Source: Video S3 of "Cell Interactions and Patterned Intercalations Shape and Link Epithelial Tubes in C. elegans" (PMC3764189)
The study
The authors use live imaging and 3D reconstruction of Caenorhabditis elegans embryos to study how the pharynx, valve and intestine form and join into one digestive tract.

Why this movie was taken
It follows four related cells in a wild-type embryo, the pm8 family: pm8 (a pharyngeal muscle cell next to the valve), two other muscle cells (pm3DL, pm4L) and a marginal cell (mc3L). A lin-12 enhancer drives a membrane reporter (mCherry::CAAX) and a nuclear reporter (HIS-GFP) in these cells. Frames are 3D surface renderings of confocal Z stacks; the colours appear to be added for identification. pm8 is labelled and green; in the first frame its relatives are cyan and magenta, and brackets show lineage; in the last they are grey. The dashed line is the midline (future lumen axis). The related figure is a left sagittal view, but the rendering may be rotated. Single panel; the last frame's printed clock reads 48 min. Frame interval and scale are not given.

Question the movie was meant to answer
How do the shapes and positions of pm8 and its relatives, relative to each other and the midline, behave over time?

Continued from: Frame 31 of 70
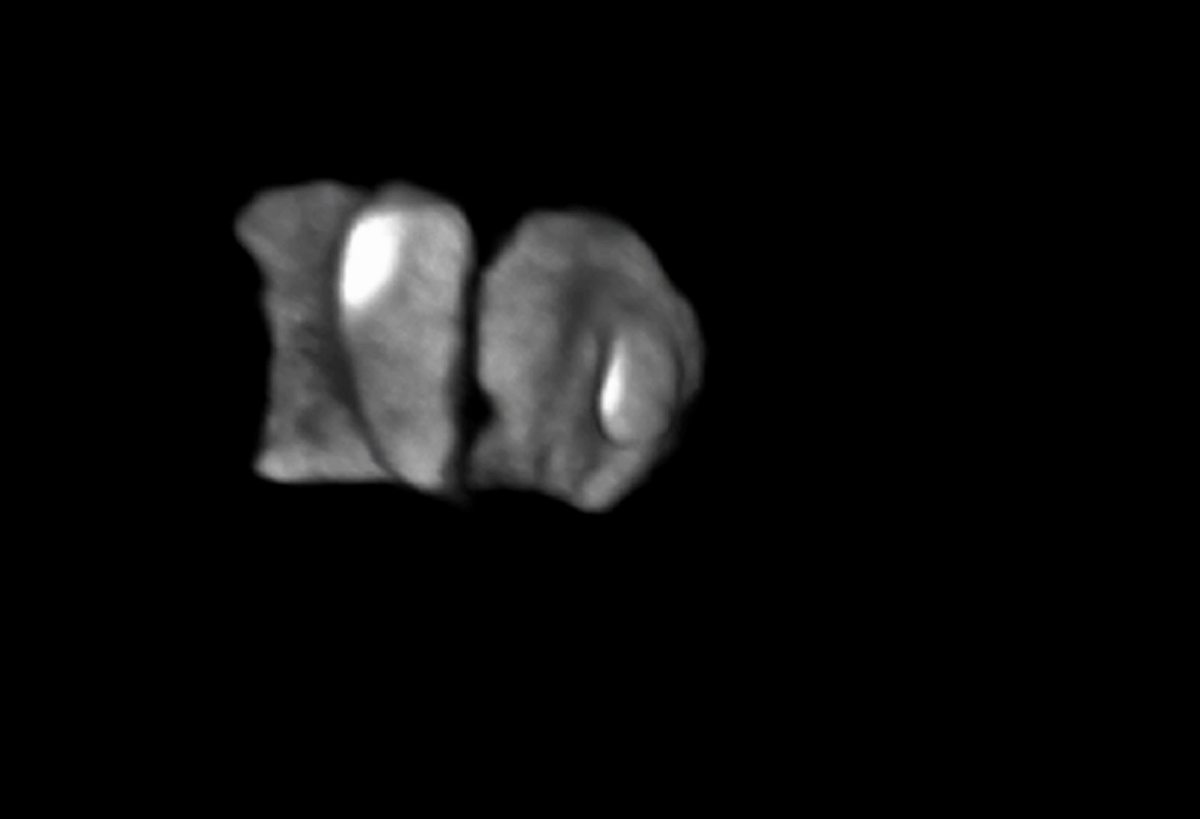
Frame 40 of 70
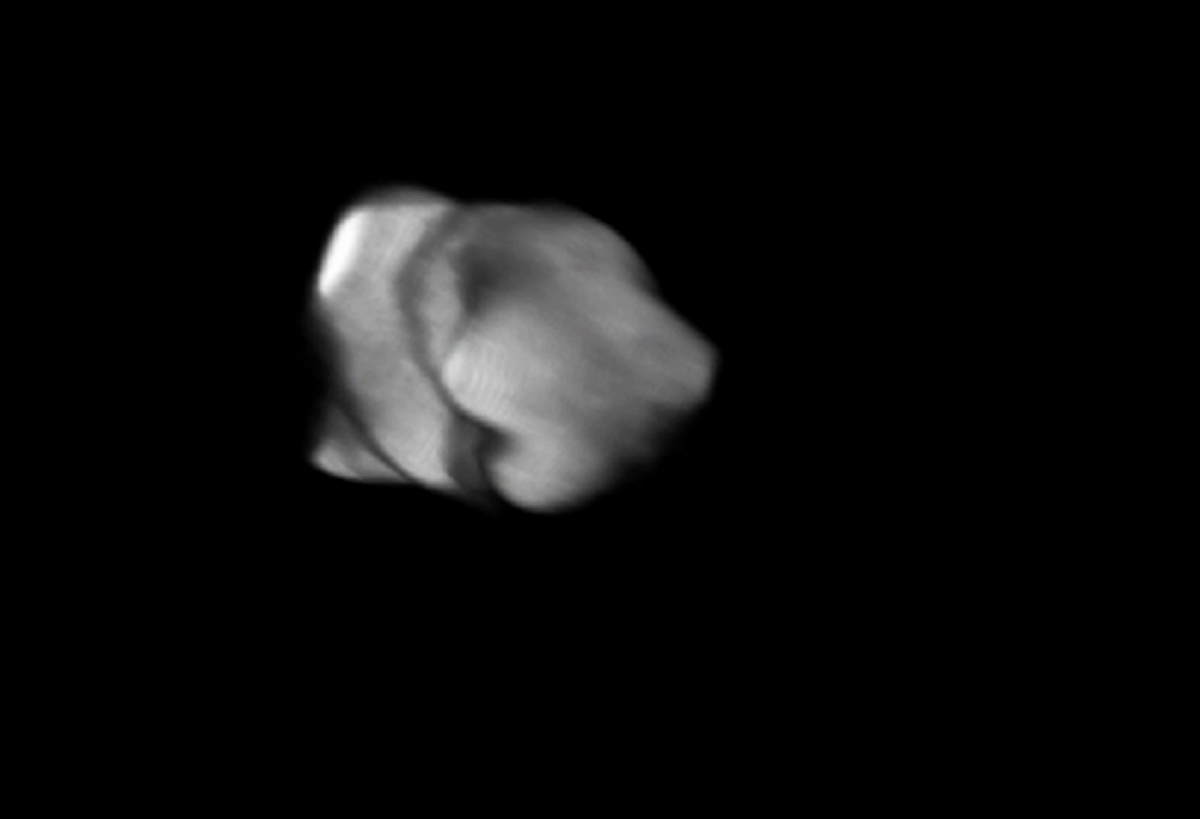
Pm8 has probably not changed. The reconstruction keeps turning toward a posterior view, exposing the cell's broad rear face. Its apparent enlargement is not spreading: every feature keeps its height above the midline while the group narrows along its length and the anterior cells pass behind one another.

Seen this way, the near lateral lobe, the far rim and the blunt inner end flow together as one surface, which supports a single pm8 plate capping its sister. It reaches out to a blunt lobe on one side and a tapered tip on the other, with a rounded projection toward the midline between them. A notch separates the near lobe from that projection, which is probably its apical foothold at the future lumen. The sister remains visible as a crescent beyond the near lobe.

pm8 is thus already broad around the outside of the lumen axis, unlike its narrower anterior relatives, but nothing closes beneath the midline end, so it is not a ring. The bright face on pm8 vanishes edge-on, again fitting a flat cut surface rather than a nucleus.

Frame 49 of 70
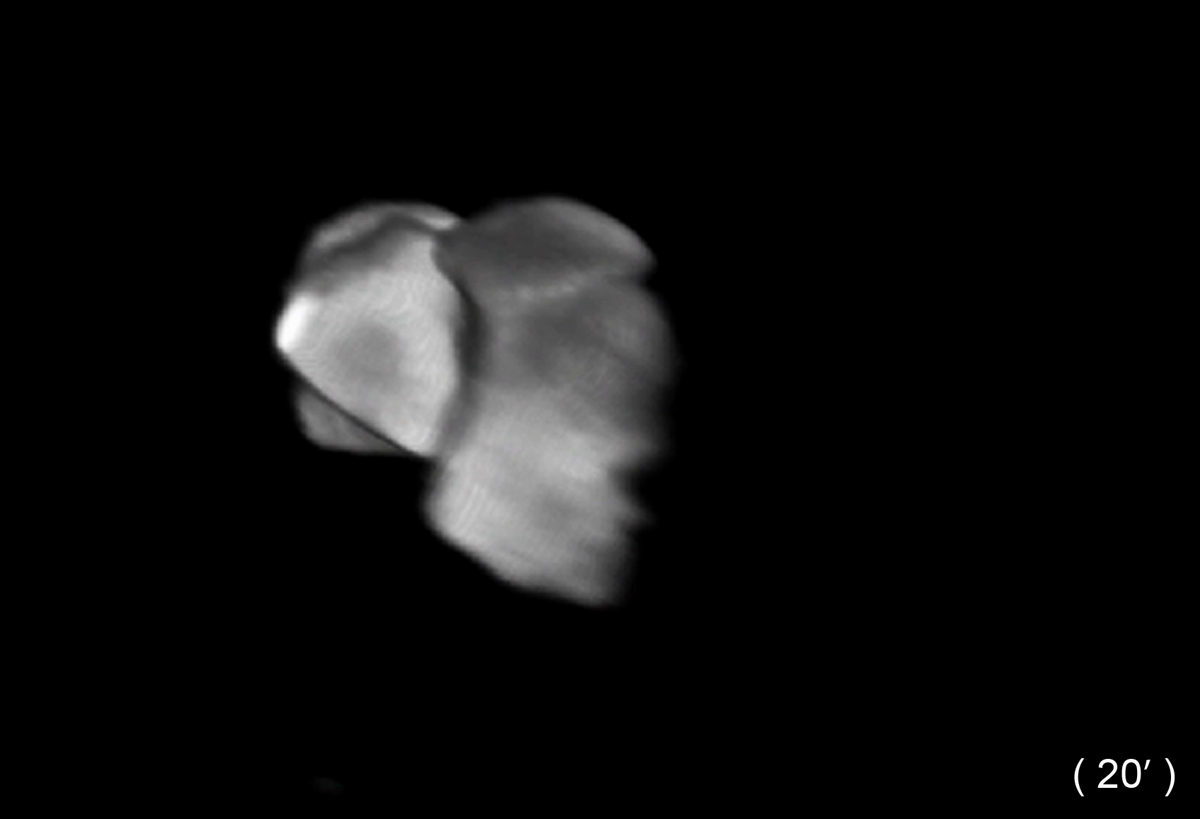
Pm8 now changes for real: it pushes across the midline between 12 and 16 minutes while its relatives largely hold their places. The rotation has ended, a clock has started, and the compass places the whole family on the dorsal-left side of the axis, with the restored overlay confirming pm8 as the whole posterior plate. In the first 4 minutes the notch between its lobe on the left-ventral side and its midline foot fills, leaving a broad, blunt face. Through 12 minutes the cell reshapes but stays entirely on its starting side. By 16 minutes a pointed front has broken out beyond the midline, toward the ventral-right, and by 20 minutes it is broad and blunt. Meanwhile the tapered dorsal-right tip, drawn out to a thin spike at 12 minutes, has gone.

A front that broadens while a trailing tip withdraws suggests that the cell body is relocating rather than merely sending out an arm. In the neighbouring intestine, cells rotate around the lumen in a similar way: a thin leading protrusion fills with cytoplasm while the trailing pole rounds up (PMC4817974). The anterior cells' inner ends stay level, consistent with retained apical anchorage. No ring is visible, and the dim, rounded mass left dorsally is probably mainly pm8's sister.

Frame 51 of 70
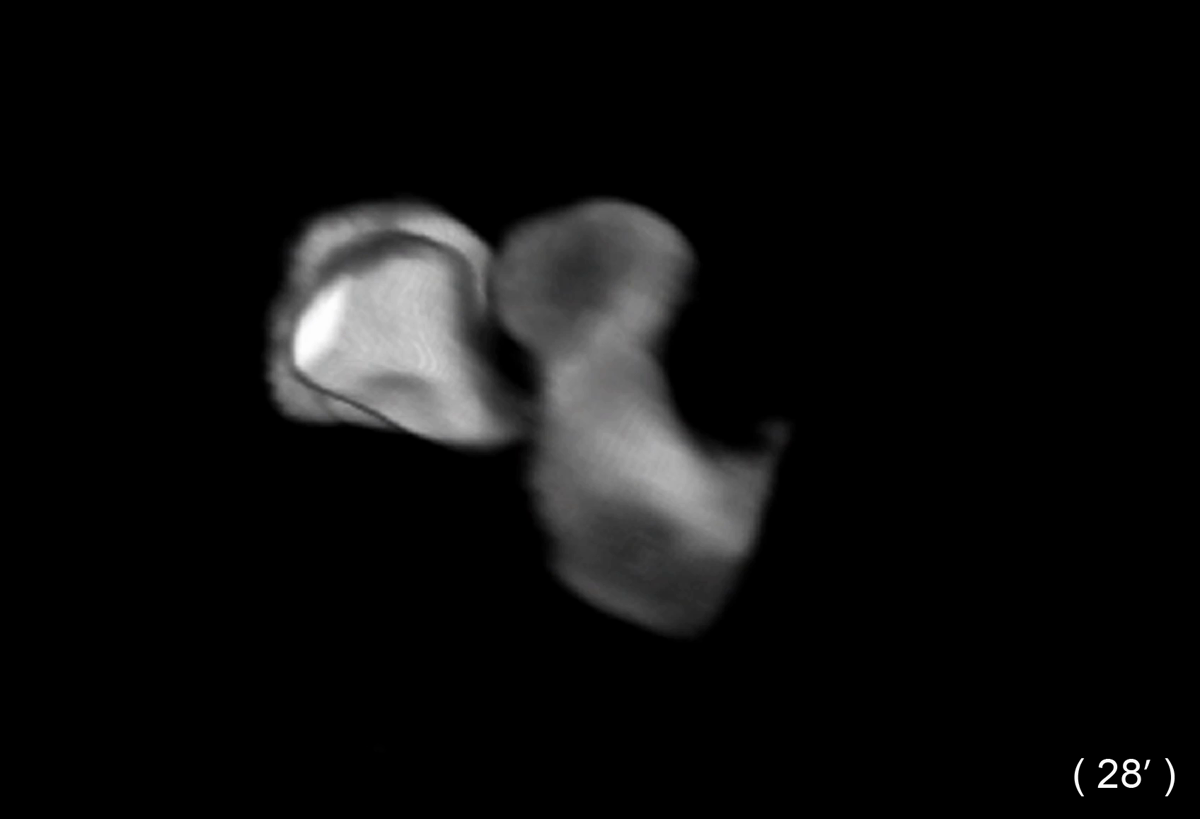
Pm8 now straddles the midline, with at least a third of its visible area beyond it, and starts to curve. By 24 minutes its upper flank has drawn in, exposing a waist below the rounded dorsal mass. By 28 minutes a concave bay separates that mass from a hook, tipped by a small knob, that turns back dorsally on the far, probably right, side. This is the first shape that looks like wrapping: the front crosses first, then an edge bends around the central axis. The hook may be an early arm, though a retracting remnant could look similar, and no ring has closed.

The far end of pm8 dims as a broad band rather than a rounded patch, which could be a surface angled away from us as easily as a nucleus excluded from the membrane signal, so it does not show where the nucleus is. The rounded dim area in the dorsal mass is a better nuclear candidate and supports that mass being the sister. The waist could be her stalk or pm8's trailing part.

The sister pairs also separate along the axis, while an anterior cell's inner end extends toward the posterior pair. Its foot may remain anchored near the midline as the primordium lengthens.

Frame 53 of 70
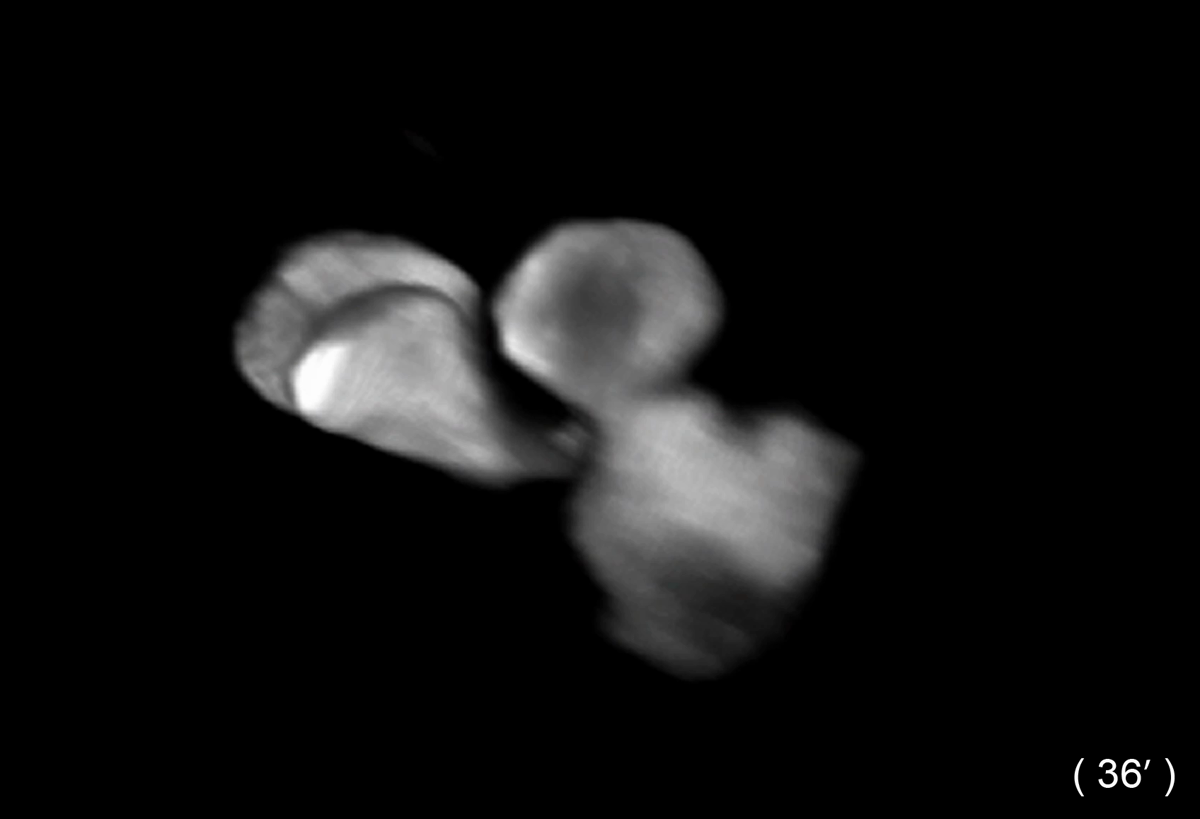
Pm8 gathers its body around and beyond the midline while its sister stays dorsal. Through 32 minutes the thick waist between them persists; by 36 minutes it has narrowed to a short neck beneath her rounded body, and pm8's main mass looks larger. Some of the waist was therefore probably pm8's trailing part, since withdrawn into the main cell. The rounding and withdrawal of a trailing pole would fit a cell rotating around the lumen.

The hook has thickened into a blunt shoulder rather than shrinking, which argues against a retracting remnant. A second shoulder rises beside the neck, leaving a shallow notch. These could be early arms flanking the lumen axis, but some change in view is possible because the group also tilts, and no ring is visible. pm8's far end remains a broad dim band, which could be shading, so the position of its nucleus stays unknown.

An anterior cell's thin foot now reaches the neck, so the relatives probably keep apical contacts near the midline as their bodies separate.

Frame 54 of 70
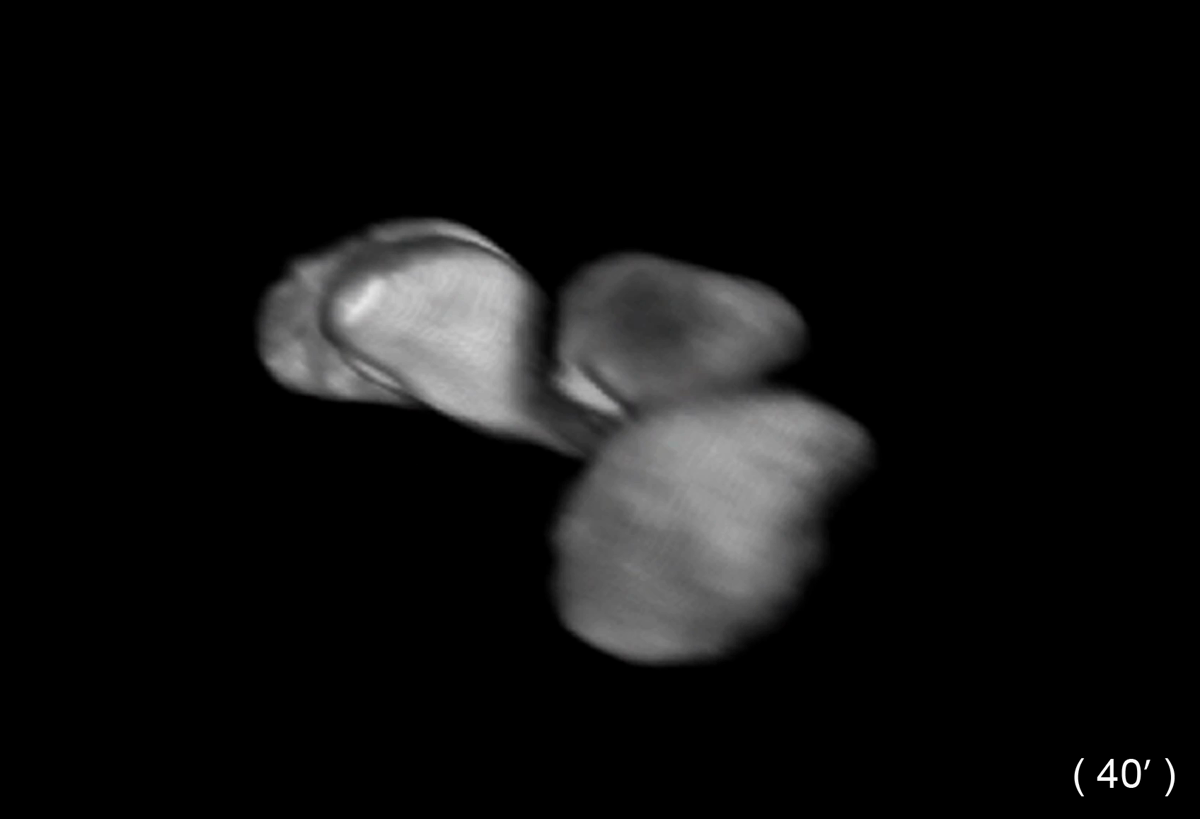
Pm8 has rounded into a compact cell straddling the midline, with nearly half of its visible area beyond the starting line, and now looks separate from its sister. The neck that joined them at 36 minutes is replaced by a shadowed boundary: it may have been drawn into pm8, or it may be hidden, since pm8's dorsal edge still fits against her. The notch between its two shoulders has filled, leaving one blunt dorsal-posterior corner. This weakens the reading of the shoulders as a pair of early arms: they may have been transient contours of a cell still pulling itself across. There is no ring yet.

The sister stays dorsal but has lengthened posteriorly, over pm8's shoulder, perhaps into space pm8 vacated. Her inner end and the anterior cell's foot converge at pm8's dorsal edge, where a bright sliver, probably part of one of these feet, is now exposed. The relatives thus still appear to meet near the future lumen. The anterior pair overlaps differently, so some of the change probably reflects tilting of the embryo or view.

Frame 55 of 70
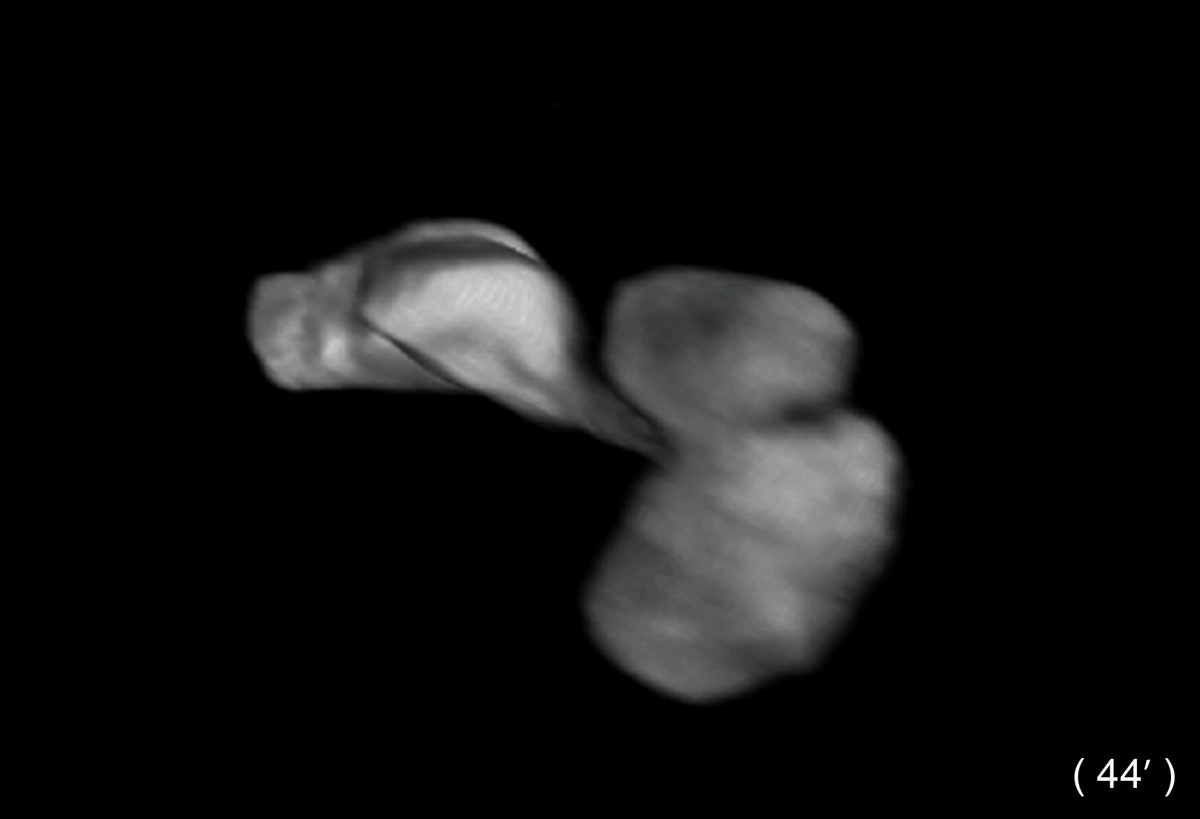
Pm8 keeps its new position across the midline and broadens into a taller slab beneath its sister, so the crossing appears largely finished while its shape is still changing. Its projecting dorsal-posterior corner merges into a smooth posterior flank, which fits a transient bulge being absorbed rather than an arm growing around the lumen. No ring is visible.

The sister becomes more compact and sits squarely on pm8's dorsal side. A dark cleft parts them posteriorly, but toward the anterior their surfaces blend. They may still touch near the lumen axis, though overlap could look the same.

The anterior cells spread out along the axis, and the nearer one's foot is drawn into a long, thin taper that still ends where the sister meets pm8. Retained apical anchorage while the primordium lengthens would explain this, although tilting probably contributes, since the bright sliver is now hidden.

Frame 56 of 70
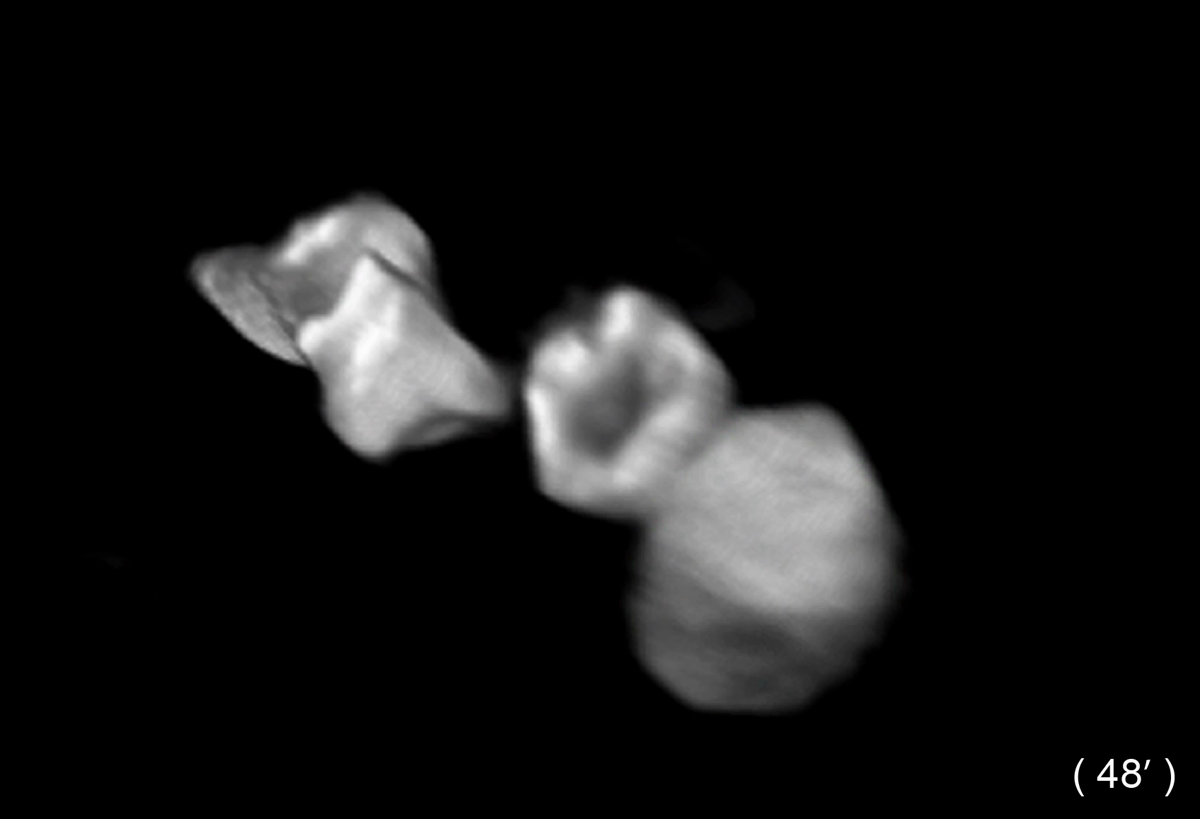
Pm8 remains across the midline as a compact, rounded posterior cell with its bulk toward the ventral side, so its crossing persists even though the whole family now looks different. Within 4 minutes all four cells change outline and the group tilts steeply, which suggests that the embryo rolled or bent, or the view shifted, more than that each cell remodelled separately.

The ring-like profile is probably not pm8 encircling a lumen. It sits in the sister's place, anterior and dorsal to pm8, and its bright rim around a dim centre fits mCherry::CAAX membrane around unlabelled cell interior, perhaps exposed where the imaged volume cuts the cell. pm8 itself shows no opening.

The sister now meets pm8 along a shorter border, so the two may be separating, though the new angle could also hide contact. The nearer anterior cell's long foot has become a short point ending just before the sister, with only faint signal between them. This weakens the view that its foot stayed at the sister–pm8 junction: it may have withdrawn, or thinned below detection.

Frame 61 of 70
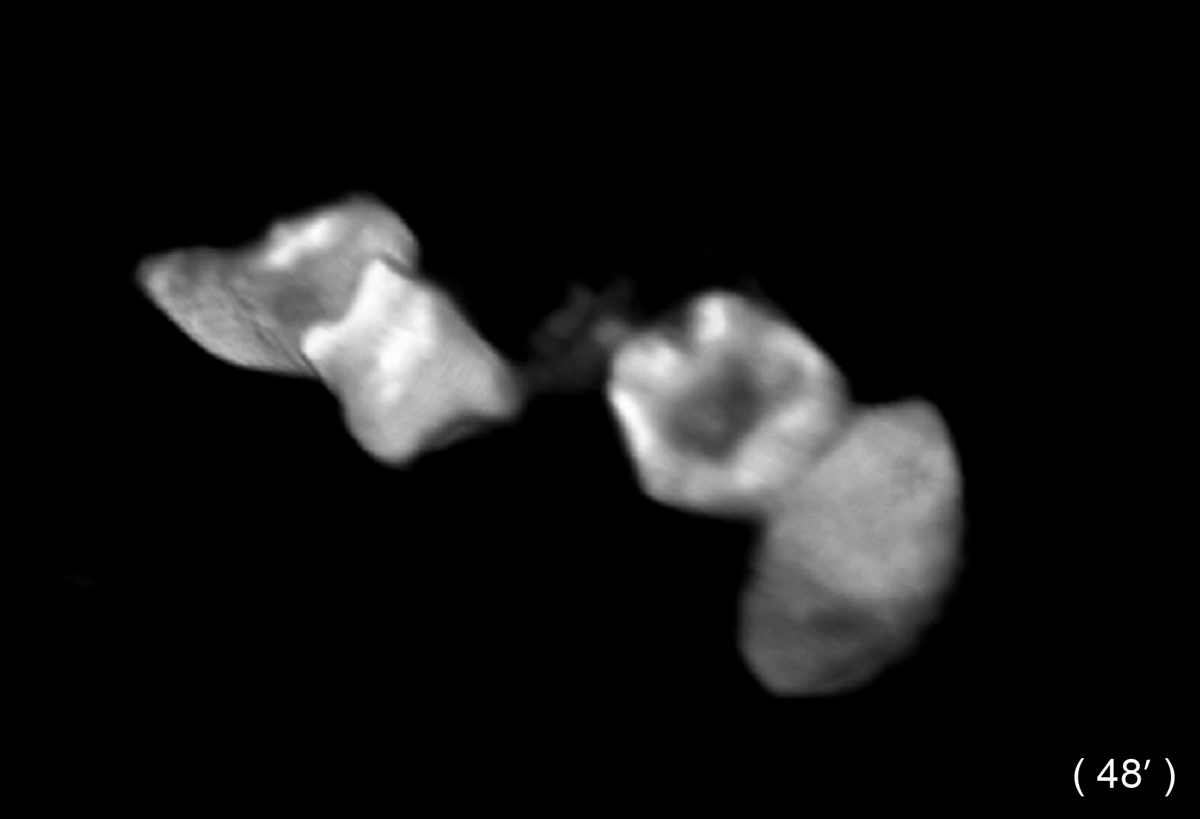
Pm8 has probably not changed further: the clock holds at 48 minutes and the reconstruction is turning again. The restored overlay confirms that the large posterior cell is pm8. The drawn midline is hidden behind the sister and the front of pm8, then emerges from partway across pm8's rear face, so pm8 now straddles the future lumen axis, with about 70% of its visible face beyond the line on the ventral side. At the start of the clock the whole of it lay on the other side. That would suit a cell wrapping the axis, but no opening is visible here.

As the view turns, pm8 narrows along the axis while staying nearly as tall, and the gap between the anterior pair and the sister widens without any real separation. pm8 is therefore probably a broad transverse plate, which looked rounded because we saw its rear face obliquely.

The sister's bright rim and dim centre persist as an unlabelled interior would. Faint signal in the widening gap could be a thin foot linking her to the anterior cell, or background.

